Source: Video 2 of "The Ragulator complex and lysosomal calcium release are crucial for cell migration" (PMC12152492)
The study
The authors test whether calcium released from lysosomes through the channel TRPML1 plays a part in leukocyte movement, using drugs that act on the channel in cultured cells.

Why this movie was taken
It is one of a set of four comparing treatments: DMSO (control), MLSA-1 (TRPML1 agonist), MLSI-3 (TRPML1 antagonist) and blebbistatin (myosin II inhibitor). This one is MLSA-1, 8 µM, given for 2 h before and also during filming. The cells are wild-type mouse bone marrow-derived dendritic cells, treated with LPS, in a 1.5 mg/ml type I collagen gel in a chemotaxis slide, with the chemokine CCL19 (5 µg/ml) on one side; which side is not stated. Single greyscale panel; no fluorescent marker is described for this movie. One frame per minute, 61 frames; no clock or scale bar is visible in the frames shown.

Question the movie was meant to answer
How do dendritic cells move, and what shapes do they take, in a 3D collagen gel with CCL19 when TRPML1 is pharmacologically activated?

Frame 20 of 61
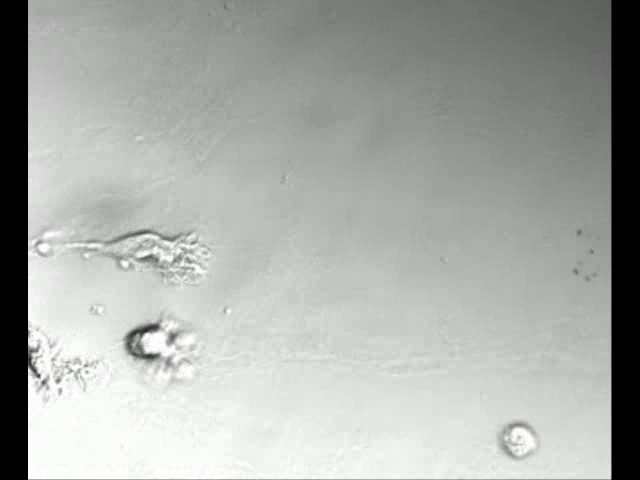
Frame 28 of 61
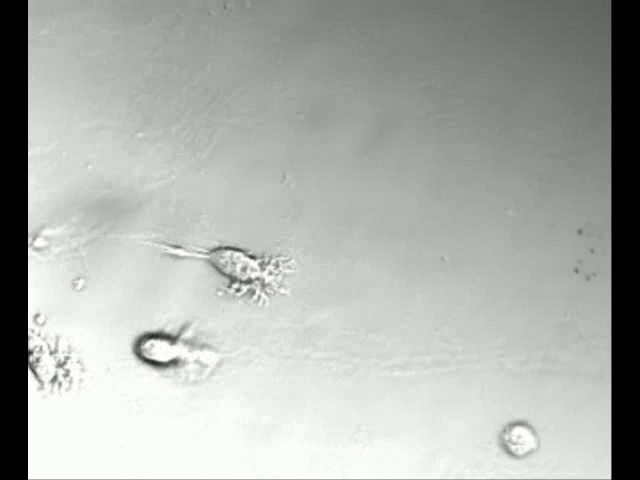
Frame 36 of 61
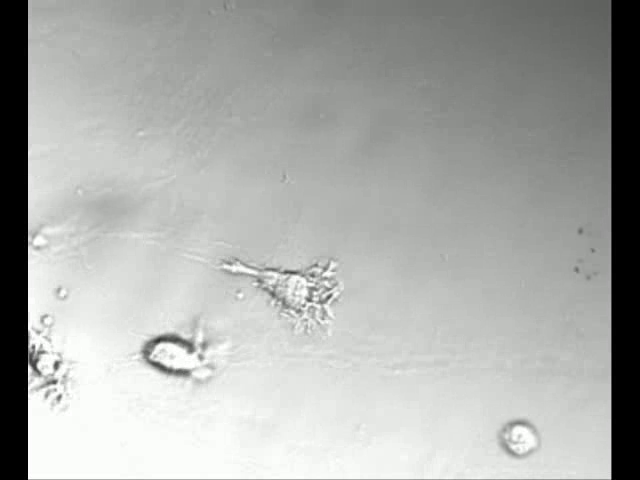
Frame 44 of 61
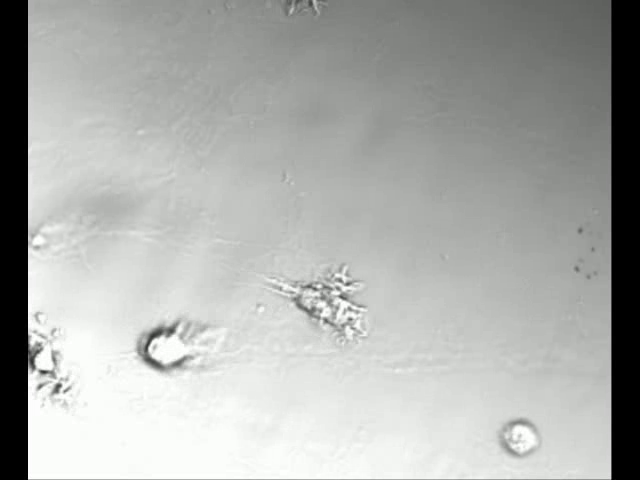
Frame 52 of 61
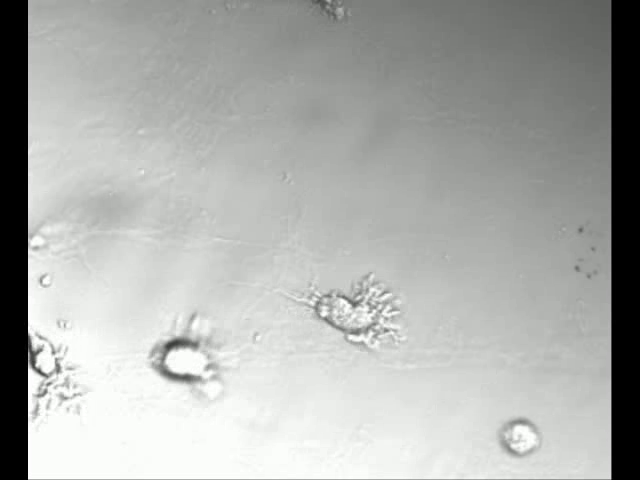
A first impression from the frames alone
A knob and a fan of threads persist at the old anchor, some threads lying off the tail's path. Seen: as the tail thins and leaves the knob (about frames 20-25), fine threads become visible around it. They and the knob persist to the end, long after visible pulling has stopped. Some threads run obliquely, across gel the tail did not visibly occupy. Established: leukocyte tails can shed fragments and retraction fibres, and cells can align collagen. Inference: a shed rear alone would leave threads mainly along the track, so the oblique ones fit collagen drawn toward the anchor and plastically reorganized. A migrating dendritic cell may thus leave a lasting membrane deposit, a matrix mark, or both. A separate object that snagged the tail, or threads revealed by a small focus shift, remain possible.

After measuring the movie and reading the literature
Crawling immune cell leaves its tail tip behind
In two of the three cells seen to let go of a long tail, a small knob stayed behind in the collagen gel, most likely the tail's own tip; in one of the three, faint threads of unknown make-up also stayed behind.

The composition of the knob and threads cannot be tested here: this movie has no membrane or collagen label and no z-stack. What can be tested is whether they exist, when they appear, and whether the cell had been there.

They exist. In frames 3-8 the upper dendritic cell's body tapers into a bright knob at the left image edge; a bare tail then joins them and leaves around frames 20-25. The knob remains to frame 61. A fan of threads appears near it: its match to the later pattern goes from 0.29 at frame 22 to 0.91 at frame 25 and stays at least 0.84.

The knob is probably the cell's own tail tip. It moves a few pixels away from the cell as the tail goes, as a loaded anchor would, although the attached tail may bias that measurement. Across the paper's movies, three cells completed a tail release: a knob stayed in two (V2 and V6) and not clearly in the third, V1. The V2 cell also released a later tail without an obvious knob. Both labelled movies have a LysoTracker-positive terminal knob; only V6 releases, and its knob keeps most of its red signal, which falls from 16,670 to 14,311 over frames 15-27. V6 is a DMSO control, so the event does not need the TRPML1 agonist. However, V6's knob is present from the start and a faint gap separates it from the visible tail, so a separate body is not excluded.

The argument for plastic collagen fails. The main oblique thread lies off the tail's path, but along a strip that a side protrusion filled in frames 7-14. Retraction fibres would lie there too. One track fibre was visible before the cell arrived. Image quality also changed: two of five far-field windows rose between frames 21 and 25, and all were clearer by about frame 50. The local jump is larger, but imaging may contribute. Collagen bundling is possible, as traction can leave lasting bundles; no inward fibre movement was seen.

The paper prints both events without remark, in Figs 1H and S1C. The nearest known work is on migrasomes and retraction fibres, and on neutrophil fragments left in vessels. What remains new is only the setting, and ten keyword searches are weak evidence that it is unpublished. The next test is membrane dye with collagen reflection, in a z-stack taken through tail release.

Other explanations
1. Collagen drawn to the anchor and set (first reader's inference): about 25%, within the 40% above. For: the anchor moves on release; cell traction can leave lasting bundles (PMC5635002, a check, paired cancer cells). Against: its key argument fails because the main oblique thread lies along a former side protrusion; no fibre was seen moving inward. Test needed: collagen reflection; not available.
2. Pre-existing collagen hidden or unresolved: about 15%. For: one track fibre was there before. Against: no thread detectable in the cleared oblique strip in frames 16-20, at low contrast.
3. Focus, contrast or codec change as main cause of the threads: about 20%. For: blocky compression; 2 of 5 far-field windows rise between frames 21 and 25 and all later. Against: the local jump is larger (0.29 to 0.91).
4. Debris or a separate small body that held the tail: about 20% for V2, higher for V6. For: border position; V6 knob predates the movie and shows a gap. Against: frames 3-8 of V2.

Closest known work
Nearest: PMC11473597 (opened), migrasome review: retraction fibres and vesicles about 2 µm left by migrating cells, including neutrophils, monocytes and macrophages. Same: threads and bodies left at a leukocyte's rear. Differs: no dendritic-cell or collagen-gel case in the passages read. 
PMC13694715 (opened): neutrophils leave fragments (average radius about 2 µm) in vessels, more when de-adhesion fails. Same: anchored tail, then fragment. Differs: neutrophils, vessel wall. 
PMC5635002 (opened): traction leaves lasting collagen bundles. Differs: paired breast cancer cells, longer times. 
PMC10431918 and PMC8487646: abstracts only. 
Left as new: only the setting, a dendritic cell in collagen with a possibly lysosome-bearing tail tip.

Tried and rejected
Texture-threshold occupancy map: too broad (saturation, block edges, halo). Fixed-window amplitudes: confounded by the cell and border, and the 'empty control' window also gained late match (0.1 to about 0.9). Knob intensity centroid: shifts left about 8 px over frames 25-61 while the template gives about 3 px or less; judged border-biased. The track template also moved up about 2.8 px by frame 61 while knob and fan moved under 1 px vertically; unexplained (drift gradient, gel relaxation or changed fibre visibility). Thread search in V1 and V6: too insensitive to count as real absence. No pixel size assigned.

